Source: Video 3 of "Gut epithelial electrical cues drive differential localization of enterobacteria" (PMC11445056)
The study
The authors record electrical activity in different regions of the mouse caecum lining, ask where Salmonella and E. coli settle on it, and test in vitro how bacteria behave in an applied electric field.

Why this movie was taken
It is part of the in vitro field tests; here both bacteria are filmed together in one chamber. Red: E. coli K12 expressing dTomato. Green: Salmonella enterica serotype Typhimurium 14028S expressing GFP. The colours label the bacteria and do not report voltage or activity. They are in motility buffer in a sealed glass-bottom microfluidic channel about 120 µm high, under a direct current field of 2 V/cm; an arrow in the movie gives the field direction. Single panel, epifluorescence, 40x oil objective; by the methods, a dual-band filter and colour camera record both colours at once. The file opens with a text card. Methods give one image per second for up to 4 min; the clock is mm:ss and ends at 03:57. Scale bar 10 µm. Not stated: whether the field is on throughout.

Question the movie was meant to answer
How does each kind of bacterium move in the same electric field, and is there any directional bias in either?

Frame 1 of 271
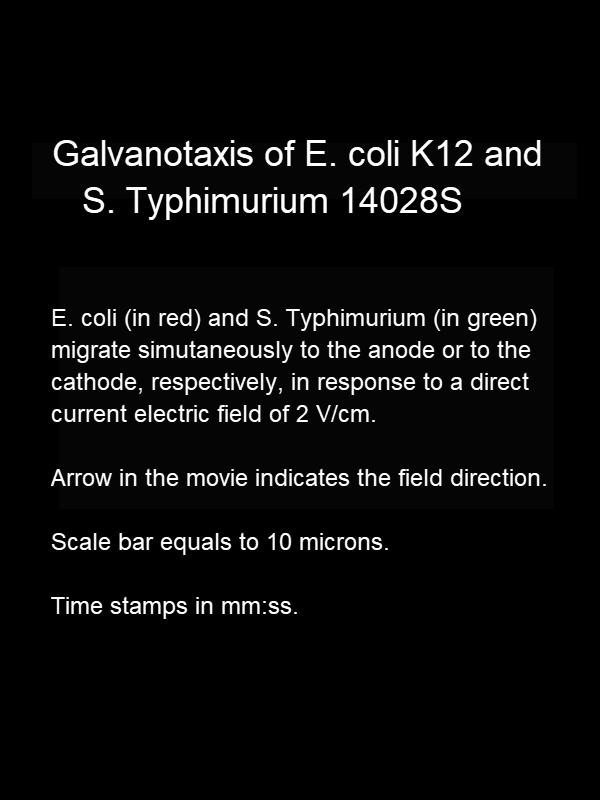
Two closely related enteric bacteria, E. coli K12 carrying dTomato and Salmonella Typhimurium 14028S carrying GFP, share one shallow channel of motility buffer, so both meet the same current, fluid and glass. Each is a rod about 2 µm long. From other work, both swim by turning helical flagella with motors driven by ion flow across the inner membrane, alternating runs with tumbles, and buffer of this kind supports swimming with little or no growth. Both also usually carry net negative surface charge, from lipopolysaccharide and other envelope molecules, which alone would draw a passive cell toward the anode, while electroosmotic flow along charged channel walls can carry fluid and cells toward the cathode.

The experiment asks whether a 2 V/cm field biases each species' movement. Over a micrometre-scale body that is only a fraction of a millivolt, small beside a membrane potential of roughly 100 mV or more. Opposite drift in the shared channel would argue against bulk flow as the sole cause, but would not by itself separate steered swimming from differences in surface charge.

No bacteria are visible yet: this text card states the authors' conclusion, E. coli to the anode and Salmonella to the cathode, which the cells' tracks must still support.

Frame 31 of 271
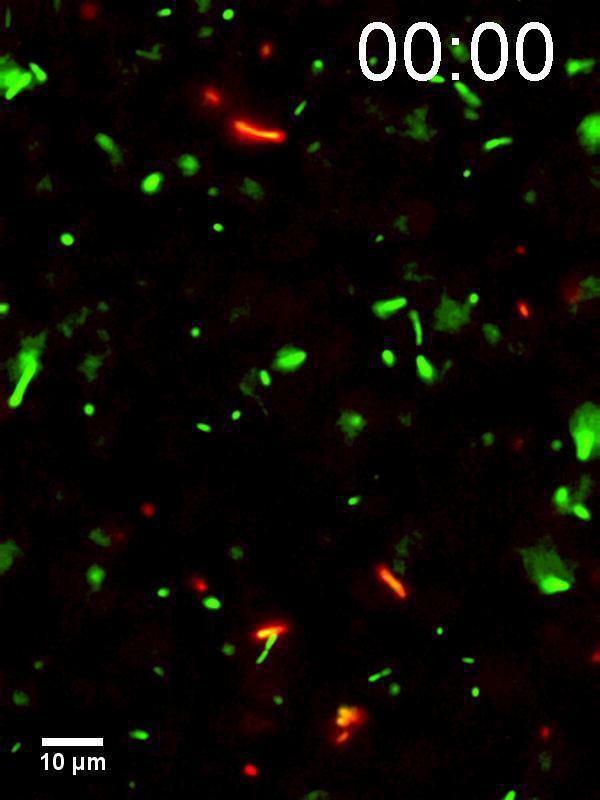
At the clock's zero, the two species share the channel as a scattered mixture, with no sorting by species and no common alignment of the rods. This is the baseline from which any directional bias must emerge. Salmonella, identified by GFP, clearly outnumber the dTomato-carrying E. coli, so E. coli's drift will rest on far fewer tracks. Hazy cells are probably above or below the focal plane, and round spots may be cells standing on end.

My earlier figure of about 2 µm is too short for several cells: some E. coli rods span roughly 5–9 µm, as do a few Salmonella, perhaps because they are filamentous or still joined after division. Longer bodies tumble and reorient less easily, so length could affect steering. One E. coli touches a Salmonella, and a few cells sit in clumps; such cells may be stuck and make poor reporters of swimming. One still shows no velocity, and without a visible arrow, neither anode nor cathode can be assigned yet.

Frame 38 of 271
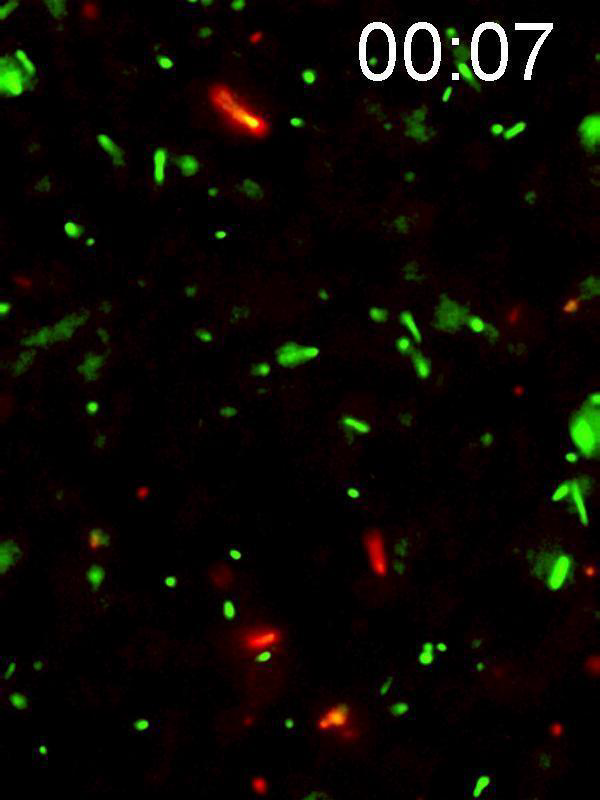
Over these seven seconds both species mostly turn and tilt near where they started, with no migration. The long E. coli swing through new orientations with one end blurring as it leaves focus, and some Salmonella pivot beside apparently fixed, hazy material. A central Salmonella shows first as a rod and then as a spot, which supports my suggestion that spots can be cells standing on end.

Most cells I can follow shift only a few micrometres. In other work, free enteric swimmers cover tens of micrometres per second, so these cells are probably not running; some may be tethered, and thermal motion could account for much of the rest. Individual cells of both species edge in various directions, but averaged over the cells that can be matched from second to second, neither species drifts faster than about 0.1 µm/s, and the two averages are not clearly different. No sorting is established, and with no arrow visible nothing can be assigned to an electrode.

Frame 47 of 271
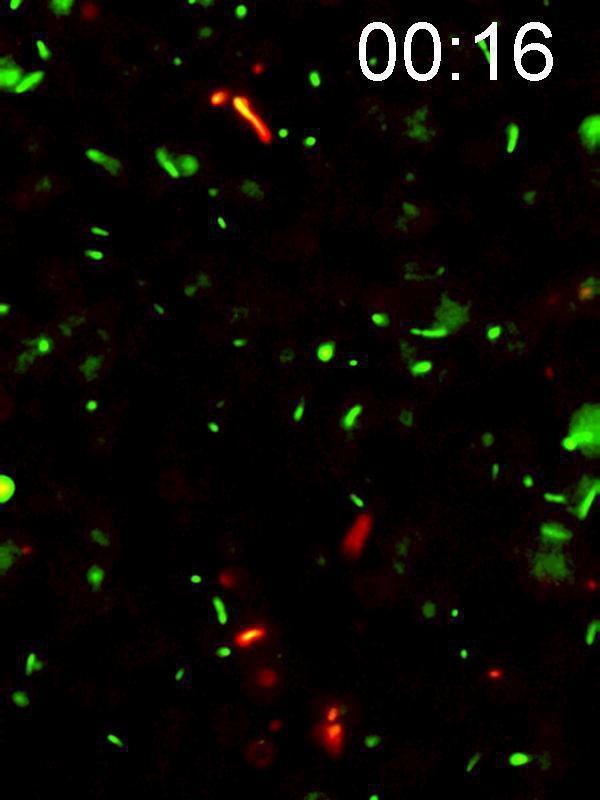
Neither species is migrating yet; individual cells wander, and their wandering looks diffusive. One long E. coli near the middle shifts by about half its body length over nine seconds, rocking as first one end and then the other comes into focus, while a Salmonella elsewhere drifts the opposite way by more than its own length. Such steps look purposeful singly, but they are close to what Brownian motion gives a micrometre-sized rod over this time, a few micrometres, and across all matched cells the average drift is under 0.2 µm/s in E. coli and under 0.1 µm/s in Salmonella. Several small E. coli move the same way as that Salmonella, one Salmonella goes against it, and others of both species hold position.

Several Salmonella swing through new angles without leaving their spots, including one beside hazy material, so they may be attached; this alone cannot separate motor torque from thermal motion.

The uppermost long E. coli and the short body beside it, which overlapped in the projection at 00:07, separate clearly again, so they are two cells lying close together rather than one long cell.

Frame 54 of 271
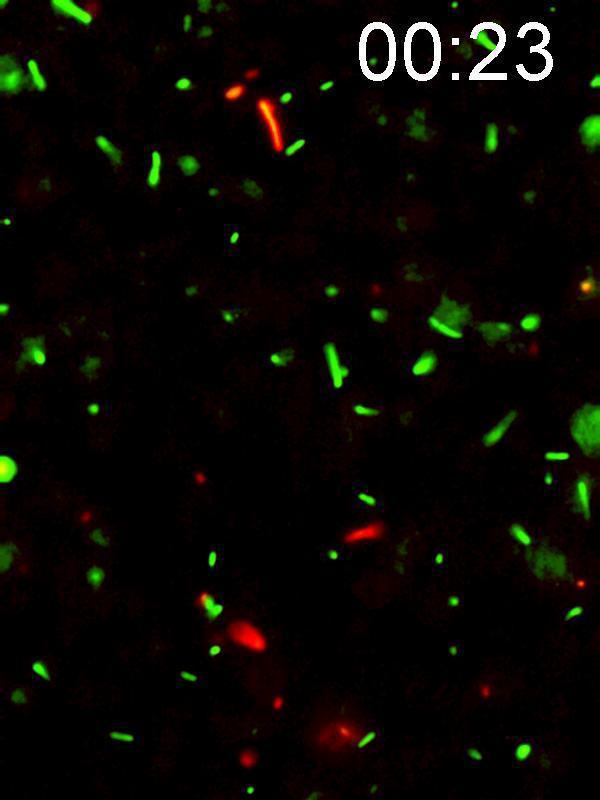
Some neighbours of the two species now move past each other, but the species as a whole still go nowhere. The upper long E. coli and its short companion advance together by about a third of the rod's length, while a small Salmonella just beyond the rod's tip edges the opposite way until they nearly touch. Lower down, another Salmonella leaves the hazy material and slides more than its own length in that same direction, steadily rather than in one jump. Opposite motion between such close neighbours argues against a uniform flow; independent random motion explains most of it, with slow swimming likely for the steadier slider.

There is no species rule behind these encounters. Several small E. coli drift the way these Salmonella do, the long E. coli near the middle now mainly turns, and the average displacement of each species along this axis is close to zero.

One Salmonella goes from a spot to a long rod and swings around without travelling, so it may be tethered at one end. No arrow is visible, so neither direction can be assigned to an electrode.

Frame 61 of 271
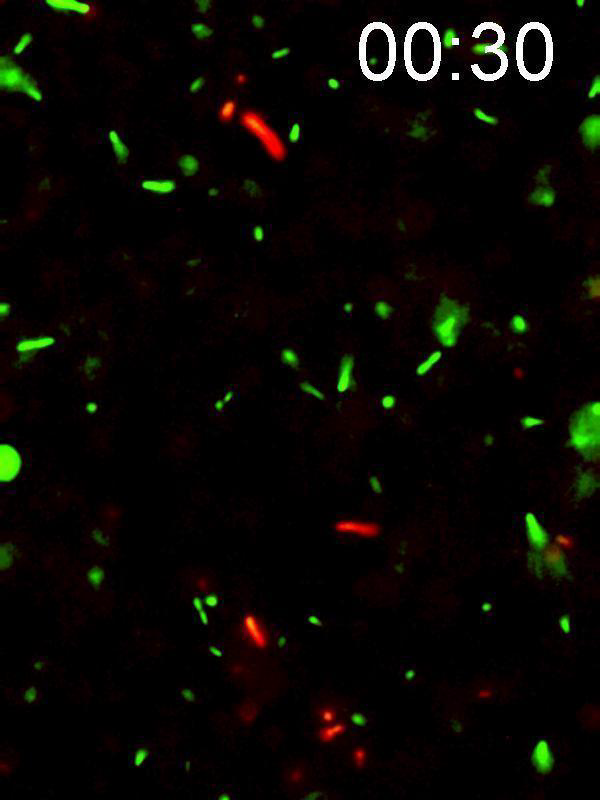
The close meeting between species turns out to be a brief encounter, not adhesion. The small Salmonella overlaps the tip of the upper long E. coli for a second or two around 00:25, then comes free and moves up along its side by most of its own length. They may have touched, or only crossed at different depths. The short E. coli companion, which had been advancing with the long rod, now doubles back by about its own length, so its earlier advance was not a lasting heading; a cell that reverses like this is more likely jittering than migrating. The long E. coli advances less and mainly turns, one end blurring as it tilts through the focal plane.

Other cells show no species rule either: a small E. coli near the edge of the field travels the same way as that Salmonella, by about twice its own length or more, and the other two long E. coli stay put, tilting and turning.

A Salmonella beside the upper E. coli swings through about a quarter turn with little net travel, perhaps pivoting on one attached end. Such cells would hide any field bias. Without a visible arrow, neither electrode can be assigned.

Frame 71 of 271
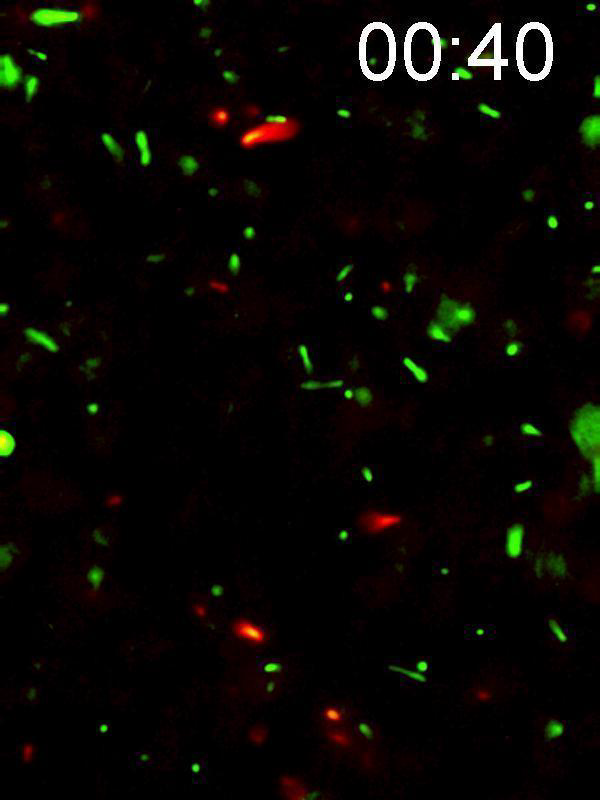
A few cells travel further than their neighbours, in opposite directions, but their headings do not last. The middle long E. coli slides about half its length over ten seconds, reversing the direction it took before 00:16, as a randomly wandering body would. A small E. coli that comes into view below the upper group is steadier, covering about three of its own lengths, more than diffusion would usually give, so it may be swimming slowly or riding a local flow. Meanwhile a large Salmonella pulls away from hazy material on the far side of the field, going the other way by about half its length, and a smaller one creeps similarly. One Salmonella near the bottom goes with the E. coli, and the lower long E. coli only turns. With no arrow shown, nothing here ties these movements to a field.

The upper long E. coli swings through roughly 50° without net travel, while the small Salmonella overlaps it again and stays near its moving end. I dismissed adhesion too soon: they may be loosely attached, or merely crossing at different depths.

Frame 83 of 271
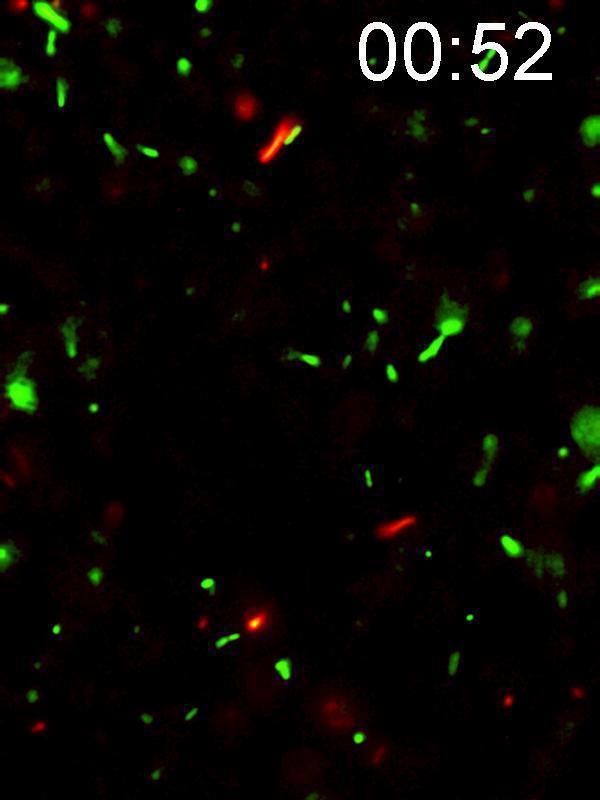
A weak lean in E. coli, if real, is far too small to count as migration. The small E. coli below the upper group covers another two to three of its lengths in its established direction, and the middle long rod creeps the same way, but averaged over all matched cells E. coli drift only about 0.1 µm/s this way and Salmonella about half that. The small cell keeps advancing even when its axis lies almost across its path, which argues for being carried by a slow local flow rather than swimming; electrophoresis cannot be credited while no field arrow is shown.

Salmonella are divided. One beyond the middle long E. coli goes the opposite way by more than its length, but one across the field and a bright clump travel partly with E. coli, and the large cell that had been drifting now only turns. Another pivots out from hazy material with one end apparently held.

The small Salmonella stays with the upper long E. coli and swings round with it, strengthening the case for loose attachment.

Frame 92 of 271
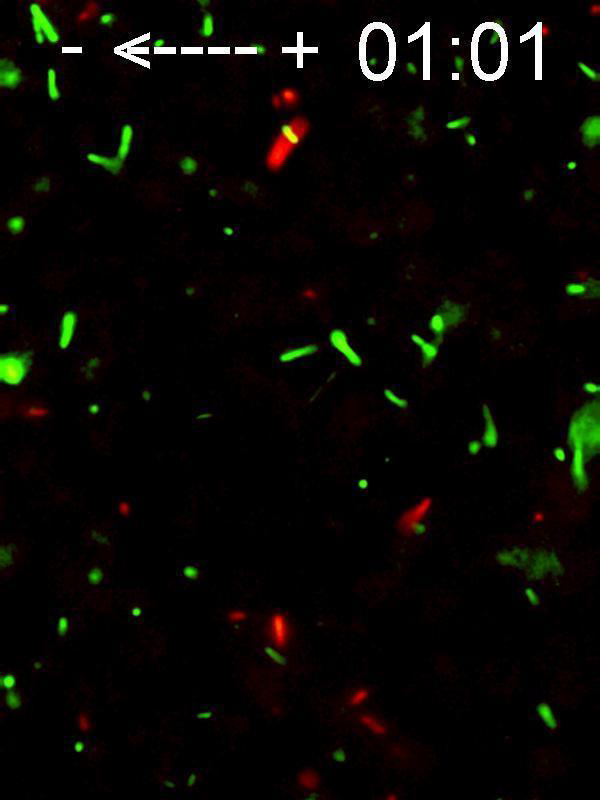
The field has probably just been switched on, and free cells of the two species step in opposite directions. The arrow first appears at 01:01, marking the anode on the side toward which E. coli moves. Between 01:00 and 01:01 the middle long E. coli, which had made almost no net progress since 00:52, and several small E. coli jump about 3–4 µm toward the anode, while several small free Salmonella jump toward the cathode. Attached cells stay put, so the stage did not shift. The first minute, with no arrow and no common drift, therefore serves as a field-free baseline: cells jittered about as Brownian rods of this size should.

So abrupt a response, without obvious realignment, suggests passive electrokinetics. K-12 strains typically lack O-antigen (PMC10578602), and in a related Salmonella shortening the O-antigen made the cell surface more negative, from about −22 to −31 mV (PMC12631911), so E. coli may be pulled harder toward the anode, while Salmonella may be carried by electroosmosis. Steered swimming remains possible: one Salmonella apparently swam about four lengths between 00:56 and 00:58.

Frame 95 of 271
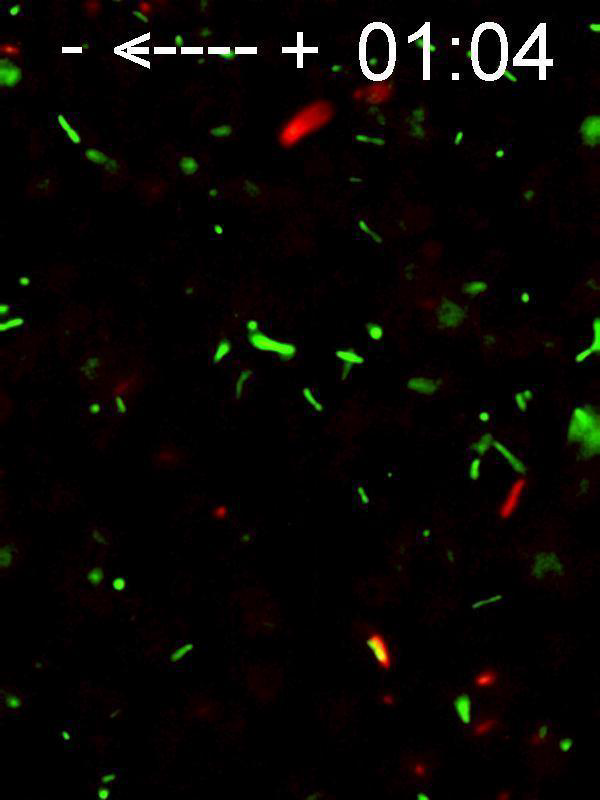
With the field on, free cells of the two species now stream past each other steadily, so the jump at 01:01 was the start of sustained drift. The middle and lower long E. coli each advance about two body lengths toward the anode in three seconds, and small E. coli near the bottom keep pace. Free Salmonella of various lengths slide toward the cathode more slowly, at about 4 µm/s against nearly 6 µm/s for E. coli.

Both kinds keep their heading while their bodies turn or lie across the path. That favours electrokinetic transport over steered swimming, though flagella could still contribute. Opposite motion of neighbouring cells in similar focus rules out uniform flow alone; perhaps electrophoresis dominates for E. coli, while electroosmosis outweighs it for Salmonella.

Some Salmonella barely move, probably because they are stuck to the glass. The blurred upper E. coli lags, while its small Salmonella partner leaves toward the cathode, so any attachment I suggested was weak or absent.

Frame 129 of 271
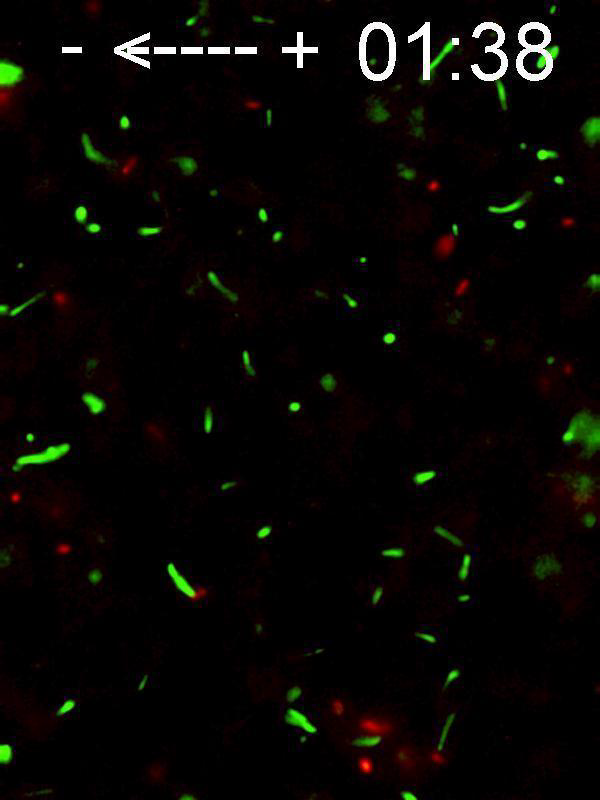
The field now sustains a two-way traffic that shows no sign of fading over 34 seconds. One long, curved Salmonella seems to travel from near the anode side at 01:21 almost out of view on the cathode side at 01:38, at nearly constant speed while its body turns. Speeds are strikingly uniform within each species: Salmonella go cathodeward at about 4.1 µm/s and E. coli anodeward at about 6 µm/s, one and a half times as fast, with little change from the first seconds of the field to the last. The upper long E. coli, which had lagged, covers about three body lengths in six seconds as it sharpens into focus, so its delay was temporary, perhaps reflecting depth or weak attachment.

Steady speed without tumble-like reversals or visible adaptation fits continuous electrokinetic drag, though it does not exclude a contribution from flagella. Depth may matter too, because electroosmosis in a sealed channel can drive a return flow.

The long E. coli have left, and mostly smaller ones replace them. Crossing cells of the two species can separate again: one overlapping pair at 01:15 was apart by 01:21. Clumps and several Salmonella, probably attached, stay put.

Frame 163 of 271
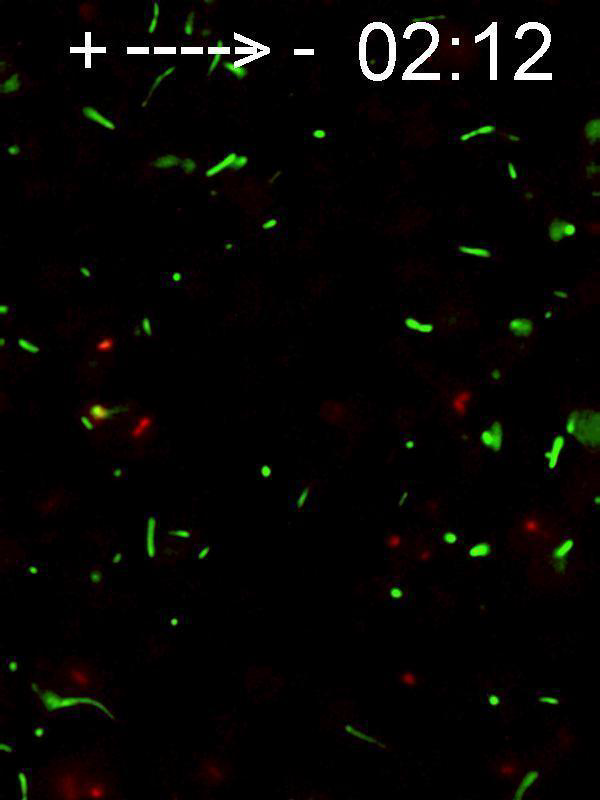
Both species reverse course when the field does, the strongest evidence yet that polarity sets their direction. The arrow flips between 02:00 and 02:01, and the cells turn back within about a second. One very bright large Salmonella or bundle records the switch in a single body: it enters from the old anode side about 01:56, drifts toward the old cathode until 02:01, then goes back the way it came, covering about two of its lengths by 02:07. Before the flip, a long E. coli crosses much of the upper field toward the old anode from 01:44 to 01:55 at nearly steady speed, while its body turns. Afterwards, E. coli travel the opposite way, toward the new anode: two that I can probably follow from 02:01 to 02:12 each cover more than half the field width at a similar pace.

A fixed leak, tilt or pre-existing chemical gradient would not reverse this way. Gradients of electrode products should also lag, yet the turn is almost immediate. Electrophoresis opposed by electroosmosis fits this speed and symmetry; rapidly steered swimming is less likely but not excluded. Much of the hazy attached material remains put.

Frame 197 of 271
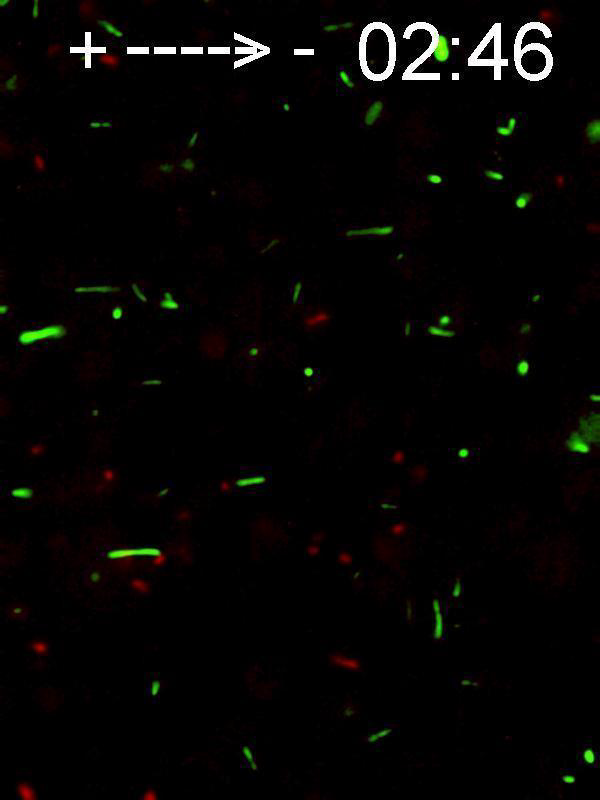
The reversed field keeps both species on their new courses, E. coli toward the anode and Salmonella toward the cathode, with no sign that either adapts by 02:46. A long, curved Salmonella probably crosses almost half the field in 11 seconds at nearly constant speed. From 02:35 to 02:40, two E. coli in different parts of the field each move about a third of its width, while a long Salmonella between them covers about a fifth the other way, turning its axis as it goes. The speeds mirror those of the first polarity, about 5.9 µm/s for E. coli and 4.2 µm/s for Salmonella, so the response is symmetric and reversible.

Such uniform speeds among cells of the same species suit passive electrokinetics better than individually steered runs, although depth could also affect the comparison.

A loose group of mostly defocused E. coli enters from the cathode side at 02:29 and spreads anodeward without clumping. Some may be cells driven out that way before the reversal, though none can be identified. Salmonella in view are meanwhile thinning out, perhaps because the supply from the anode side is running low. Some attached hazy material stays put.

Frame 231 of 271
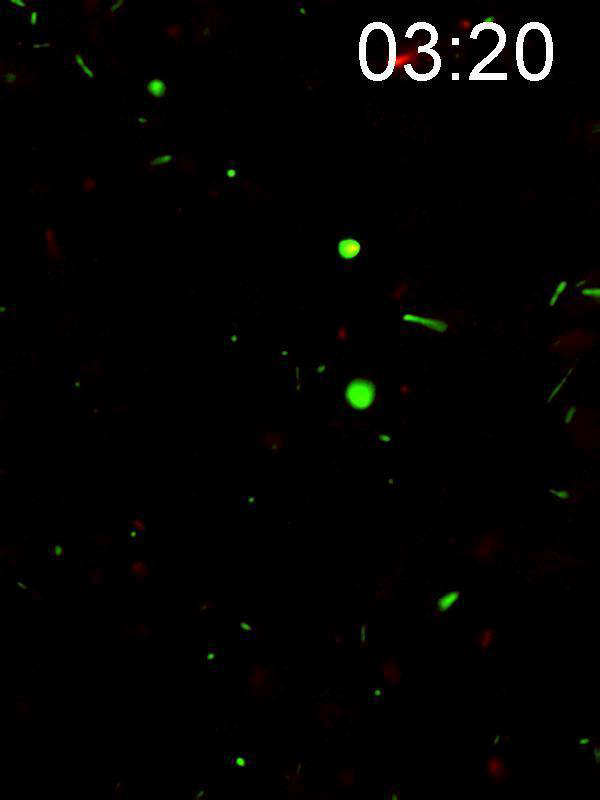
Free cells of both species stop migrating when the field appears to be switched off: the arrow disappears between 03:00 and 03:01. A bright, long Salmonella travels toward the cathode at about 4 µm/s through 03:00, covers only a last micrometre or two by 03:01, then turns and tilts there through 03:20. A second bright Salmonella halts beside it at the same moment. Several E. coli, including a long one near the cathode side, also hold position from 03:03.

Viscous drag ends coasting almost instantly at this scale, but vigorous swimmers should keep running in random directions without a field. Since most cells merely jitter, few seem to be swimming, which strengthens the case for electrophoresis and electroosmosis over steering. A lingering chemical gradient is also less likely as the driver.

That Salmonella was free yet now pivots in place, so I probably called too many first-minute pivoting cells tethered. A large rounded Salmonella or clump appears by 03:20, perhaps arriving from another depth.

